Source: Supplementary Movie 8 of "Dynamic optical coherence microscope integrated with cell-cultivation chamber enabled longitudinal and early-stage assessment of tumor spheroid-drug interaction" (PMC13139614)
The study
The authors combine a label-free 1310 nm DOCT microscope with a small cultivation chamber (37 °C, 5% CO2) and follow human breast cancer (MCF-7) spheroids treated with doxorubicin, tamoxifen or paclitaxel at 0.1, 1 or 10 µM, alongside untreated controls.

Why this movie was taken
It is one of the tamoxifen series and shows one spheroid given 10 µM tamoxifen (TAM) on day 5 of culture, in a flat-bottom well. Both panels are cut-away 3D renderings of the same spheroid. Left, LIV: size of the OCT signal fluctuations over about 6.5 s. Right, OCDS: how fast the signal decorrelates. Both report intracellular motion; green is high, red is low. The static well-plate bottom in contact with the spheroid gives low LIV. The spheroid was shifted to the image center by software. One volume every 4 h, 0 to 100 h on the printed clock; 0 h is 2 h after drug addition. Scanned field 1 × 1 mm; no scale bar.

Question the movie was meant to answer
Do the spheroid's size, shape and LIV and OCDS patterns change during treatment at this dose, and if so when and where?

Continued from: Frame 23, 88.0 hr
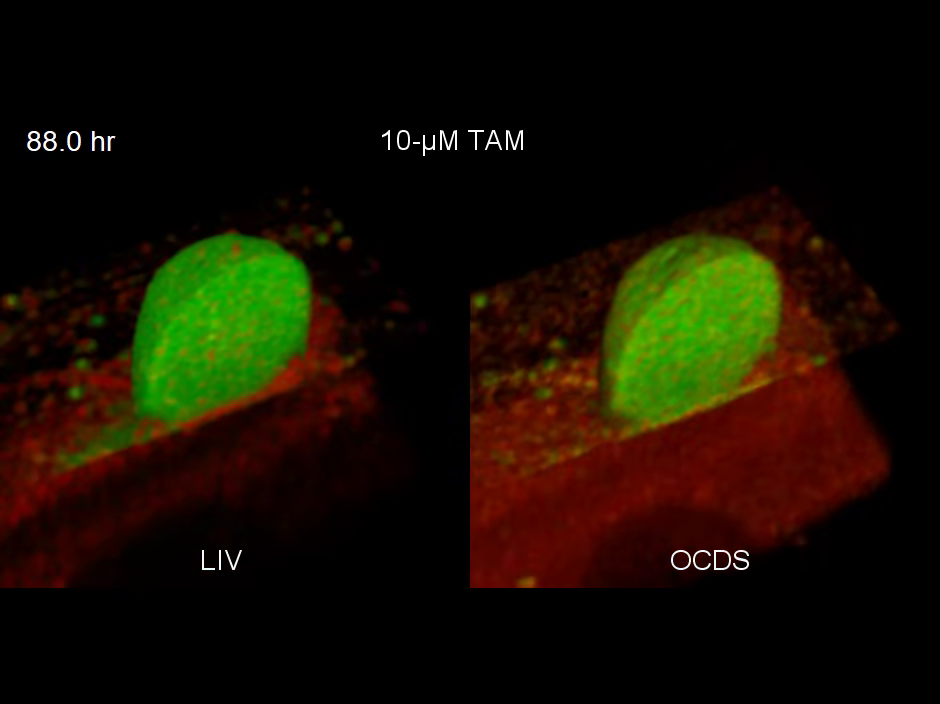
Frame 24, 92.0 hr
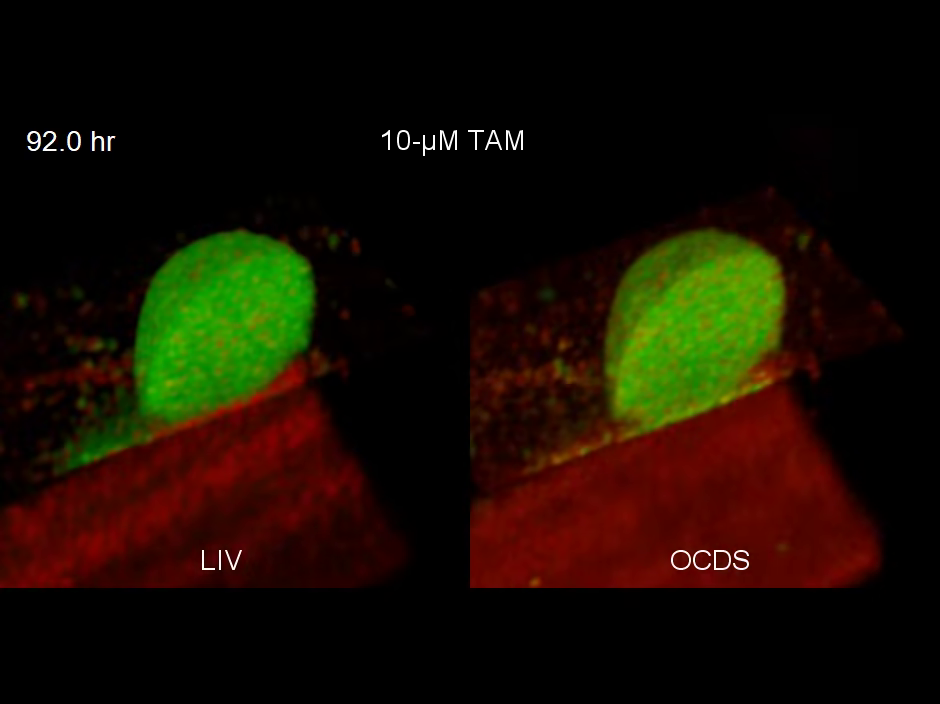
The spheroid's cells stay active about 94 h into exposure, with no sign that 10 µM tamoxifen is now overwhelming them. LIV remains high overall, with its low specks about as common as at 88 h and still somewhat denser near the middle. OCDS stays high across the cut face with almost no low specks, although the middle no longer leads the rim by as much as at 84 h. The fast centre may be fading or the outer part catching up, but the change is close to the variation between volumes. Most cells therefore still seem able to power intracellular transport, though mild stress in some remains possible.

The uncut surface looks more even again while its OCDS level has barely changed, which supports roughness or shading rather than drug damage as the cause of its unevenness at 88 h.

The spheroid keeps its smooth dome and nearly its size, which over 4 h cannot separate G1 arrest from slow growth. The fringe beside the base persists in LIV while OCDS there stays mostly lower than in the spheroid. A few spreading cells are possible, but trailing or plate-related signal remains likelier. The stronger sheet beneath the base is plate signal, not dying tissue.

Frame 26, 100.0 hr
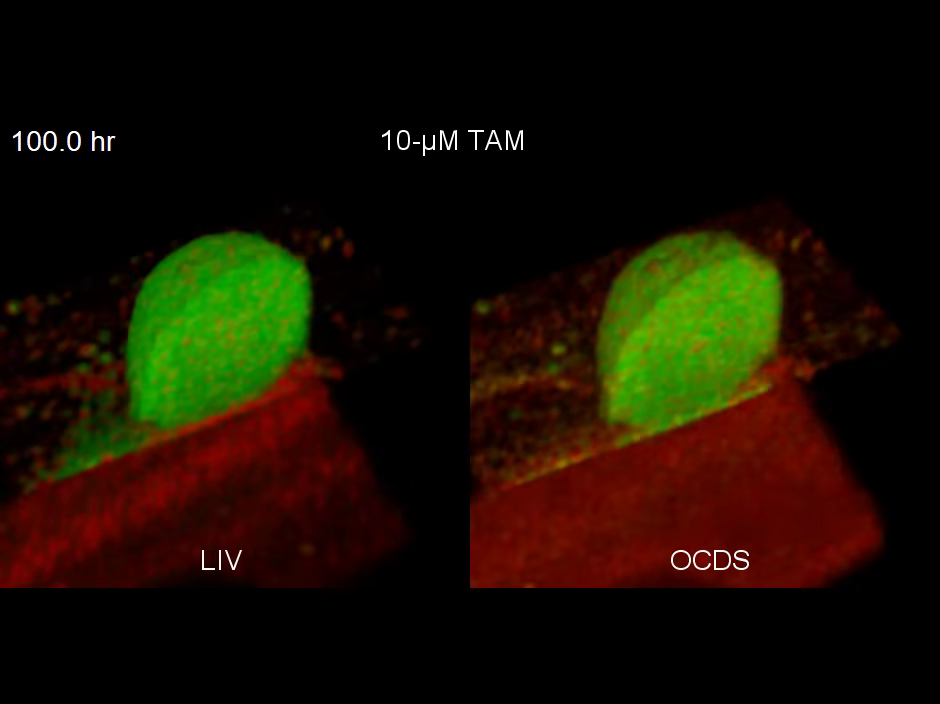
The spheroid's cells are still moving their contents vigorously about 102 h into exposure, so at the end of the series 10 µM tamoxifen has caused no widespread loss of activity here. LIV specks become denser near the middle of the cut face at 96 h and thin somewhat by 100 h, leaving a shallow central dip that has returned repeatedly since 72 h. OCDS there remains well above its level in the first day, so no slow core has formed, but the outer part of the face has now caught up and the fast centre is no longer distinct.

The uncut surface is uneven again, with a few low-LIV specks near the apex and small low-OCDS spots. Comparable spots came and went earlier, and the cut rim shows no slow shell, so stress in the outer cells is possible but not supported as a late change.

The spheroid remains a smooth dome and gains another 2 to 3% in width and height from 92 h. Over the whole series it has grown about 36% wider and 41% taller, so sustained division probably continued and complete, lasting G1 arrest is unlikely, although partial slowing is possible. The LIV fringe beside the base persists, still without equally fast OCDS, leaving cell spreading unproven.

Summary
This spheroid is a ball of estrogen-receptor-positive MCF-7 cells held together by adhesion. Its LIV and OCDS signals reflect ATP-dependent movement inside the cells. Tamoxifen blocks estrogen-driven passage through G1 (PMC2882356) and, at 10 µM, can also kill MCF-7 spheroids (PMC10858208).

The cells stay active from 0 h (2 h into exposure) to 100 h. The spheroid enlarges throughout: about 15% wider by 24 h, 23% by 64 h and 36% by 100 h, with height up 41%. If depth grew alike, volume rose roughly 2.5- to 2.8-fold. Growth was fastest in the first 20 h and slower afterwards. Continued division probably drives it, so complete, lasting G1 arrest is unlikely; swelling and shifts in the cut may contribute.

OCDS rises from 28 h, first in the centre, until about 84 h, then levels off as the rim catches up. Low-OCDS specks nearly vanish. LIV stays high, but low specks gather in the middle from 72 h. Low values along the base follow plate contact.

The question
Largely answered for this spheroid. Size increases steadily, shape stays a smooth dome, LIV dips only slightly in the centre after 72 h, and OCDS increases, centre first. The untreated spheroid of this series grew somewhat more (about 1.5-fold in linear size against 1.4-fold) and formed a core low in both signals by 100 h, as did the 0.1 µM one. The 1 µM spheroid grew about 1.45-fold and formed no such core, so dose alone does not order the results. The movie argues clearly against widespread loss of activity; with one spheroid per condition it cannot prove that tamoxifen slowed growth.

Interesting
First, OCDS goes up while the untreated and lower-dose spheroids stay level or fall. That the rise occurred is fairly secure; its cause is not. OCDS is the slope of the decorrelation over a fixed delay window, so it can rise because motion speeds up or because different motion enters that window. With LIV slightly lower in the centre, smaller and faster movements, for example from altered organelle traffic or drug-filled lysosomes, are a guess. Region-averaged OCDS over several delay windows in replicates, plus live lysosome and mitochondria imaging, would test it.

Second, no low-motion core forms. In MCF-7 controls such cores coincide with dead cells (PMC10858208). The treated spheroid never reaches the size at which the untreated and 0.1 µM spheroids show a clear low-OCDS core, so smaller size may explain the absence, but not the rising OCDS. Size-matched controls with hypoxia, EdU and death stains would separate the two.

Third, an earlier study found that 10 µM tamoxifen broke up MCF-7 spheroids and lowered both signals within three days (PMC10858208), unlike here. Differences in medium, drug delivery or culture during imaging could matter. Replicates with a viability stain and a measured drug concentration would test this.

